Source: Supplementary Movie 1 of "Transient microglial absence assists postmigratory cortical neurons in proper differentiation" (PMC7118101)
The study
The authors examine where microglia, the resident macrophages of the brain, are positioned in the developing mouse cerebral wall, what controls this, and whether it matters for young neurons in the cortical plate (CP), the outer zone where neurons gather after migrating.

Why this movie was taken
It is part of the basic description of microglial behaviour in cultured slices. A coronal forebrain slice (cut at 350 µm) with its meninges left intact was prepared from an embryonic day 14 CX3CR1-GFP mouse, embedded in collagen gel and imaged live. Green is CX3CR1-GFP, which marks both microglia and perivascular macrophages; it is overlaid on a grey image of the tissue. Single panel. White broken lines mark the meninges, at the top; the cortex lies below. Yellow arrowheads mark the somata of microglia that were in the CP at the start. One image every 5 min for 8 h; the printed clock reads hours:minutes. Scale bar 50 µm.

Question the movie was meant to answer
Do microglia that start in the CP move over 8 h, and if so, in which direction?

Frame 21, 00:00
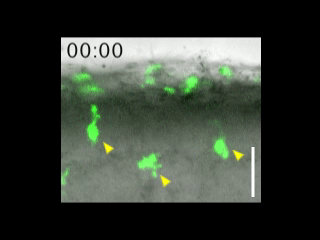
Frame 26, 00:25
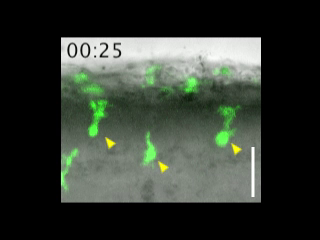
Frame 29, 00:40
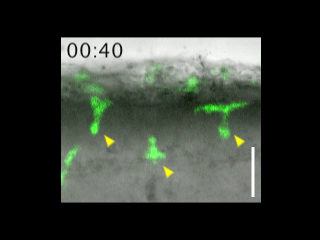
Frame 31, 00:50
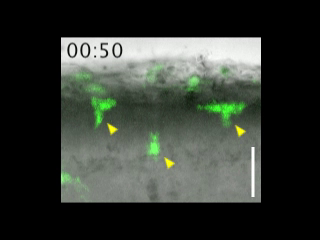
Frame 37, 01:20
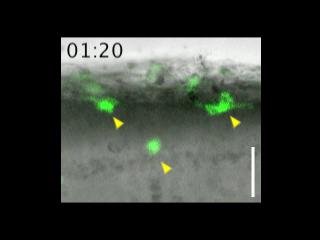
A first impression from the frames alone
A dark, GFP-negative body climbs the radial path with a process-first, body-later jump, then parks at the subpial level. Seen: the body lies deep to the microglia for the first 2 h and moves outward in steps around 02:35-02:50 and 03:25-03:45. It then rests from about 03:45 to 05:25 with a compact rear while growing a tapering outward neck (04:20-05:25). At 05:30 it is one long strand, and by 05:45 its bulk lies about 25 µm below the meninges, where it stays until 08:00. Established: a leading process followed by abrupt body transfer is typical of migrating neurons and also of ameboid cells. Inference: this is probably a self-propelled GFP-negative cell, because it moves when the microglial soma is still and jumps after the GFP tail has largely faded. The roughly 30 µm jump within 10-15 min looks fast for a neuron, and its strong transmitted-light contrast is unusual for a healthy one, so its identity is open: neuron, GFP-negative leukocyte, dying cell or vascular content.

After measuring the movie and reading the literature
Dark unlabelled body squeezes outward beneath the meninges
In one embryonic mouse brain slice, a single dark unlabelled body creeps outward along the path of a migrating microglial cell, pauses, thins into a strand and shifts about 34 µm in 15 minutes to rest under the meninges; it could be trapped blood or an unlabelled crawling cell, and this movie cannot tell which.

What cannot be tested comes first: there is no vessel, blood, death or leukocyte marker, no depth series, and only one body with one jump. The cause is therefore open.

What is seen is clear. A dark body without its own GFP lies about 100 µm below the meninges for almost two hours as a column of two or three grey units. From about 01:50 it advances at roughly 22 µm/h to the rear of the microglia that began deepest. The microglial soma then leaves for the subpial zone, while the body rests from 03:40 to 05:25 with a fixed rear and a neck growing about 12 µm outward to a green bead on the microglia's trailing process. At 05:30 it is a strand with a second mass at the far end. By 05:40 it has shifted about 34 µm, then stays about 26 µm below the meninges until the end. Neither the tissue nor the microglial soma moves with it. The first reader's description holds, except that the early advance is smoother and contact with GFP material persists.

A new measurement links the two cells: 79-98% of the body lies on ground crossed by the microglia until 05:30, then only about half after the jump, when it turns left. There is no chance baseline, so this shows a shared path, not that one guides the other.

Packed blood in a radial vessel is slightly favoured: cell-sized units, strong late darkness, and mass arriving ahead of the rear. Embryonic microglia are known to use vessels. But no wall or lumen is visible, early contrast is no greater than other cortical spots, the body curls, and it leaves the shared line. A self-moving ameboid cell is almost as likely. A neuron is unlikely from size, darkness and speed, since control neurons need a mean of 4.0 h for terminal translocation, though the pause-then-jump order is alike. Self-propulsion is possible but not shown.

The event was seen in none of five other movies, on sampled frames. A tracker that finds the slow climb here found none in Movies 5, 6, 7 and 9, but found three sideways tracks in drifting Movie 2 and lost the jump even here, so absence of jumps is weakly supported. Fig. 1c shows the body without comment; Supplementary Fig. 2 plots microglia only; searched text and peer review file are silent. Interest is low.

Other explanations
(1) GFP-negative ameboid cell moving by itself: about 37%. For: slow advance near 22 µm/h, curling, pause, neck, rear pulled through last, departure onto its own line, no drift. Against: strong late contrast, long rest afterwards, beaded start, no leading edge resolvable at 5 min; no marker. (2) Dying cell or debris, displaced or pulled by the microglia: about 12%. For: compaction and darkening, 79-98% overlap with the microglial track, green bead and strand in contact. Against: the soma is still during the jump and the body passes beyond the contact to the left. (3) Neuron in terminal translocation: about 6%. For: neck, pause, fast transfer to the top of the cortical plate (review). Against: size, late contrast, and 15 min against a mean of 4.0 h in control neurons (n = 19; whole process rather than its fastest phase, so an imperfect comparison). (4) Different objects entering focus: about 5%. For: no z-stack, rising density. Against: continuous shape in 5-min steps.

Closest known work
Nearest opened: PMC3904877, time-lapse of terminal translocation of labelled neurons in E15.5 slices. Same: process-led outward shift to the subpial zone. Differs: labelled neurons, mean 4.0 h (n = 19), against one unlabelled large dark body shifting in 15 min. PMC7644909 (opened), review of pause then rapid soma movement with the process fixed in the marginal zone; same order, other cell type. PMC8732885 (opened), review stating that embryonic microglia use vessels; same possible track, no moving dark bodies in the passages read. PMC9630450 (abstract only), vessel-guided astrocyte progenitors. Searches on blood in slices, vessel regression and red-cell uptake gave no matching event. Left as new: only the behaviour of one unidentified body.

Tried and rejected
Tissue drift (meninges 0-0.1 px). Spliced frames: only title holds are static; differences around the jump are ordinary. GFP-dim cell: no excess in most frames, excess at frames 60-64 when touched. Visible vessel: none by median high-pass. Automatic controls: a first detector fired on drift and edges; a drift-corrected tracker found the slow climb in Movie 1 but not the jump, and gave 3 false or drift-related sideways tracks in Movie 2, so absence of jumps rests on sampled frames. Path overlap has no chance baseline, and its GFP mask pools frames 21-84. Movie 5 dark pair: components merged, no speed claimed. A colour test for haemoglobin cannot be run on a single grey channel. Marker, z-stack and faster sampling tests cannot be run here.

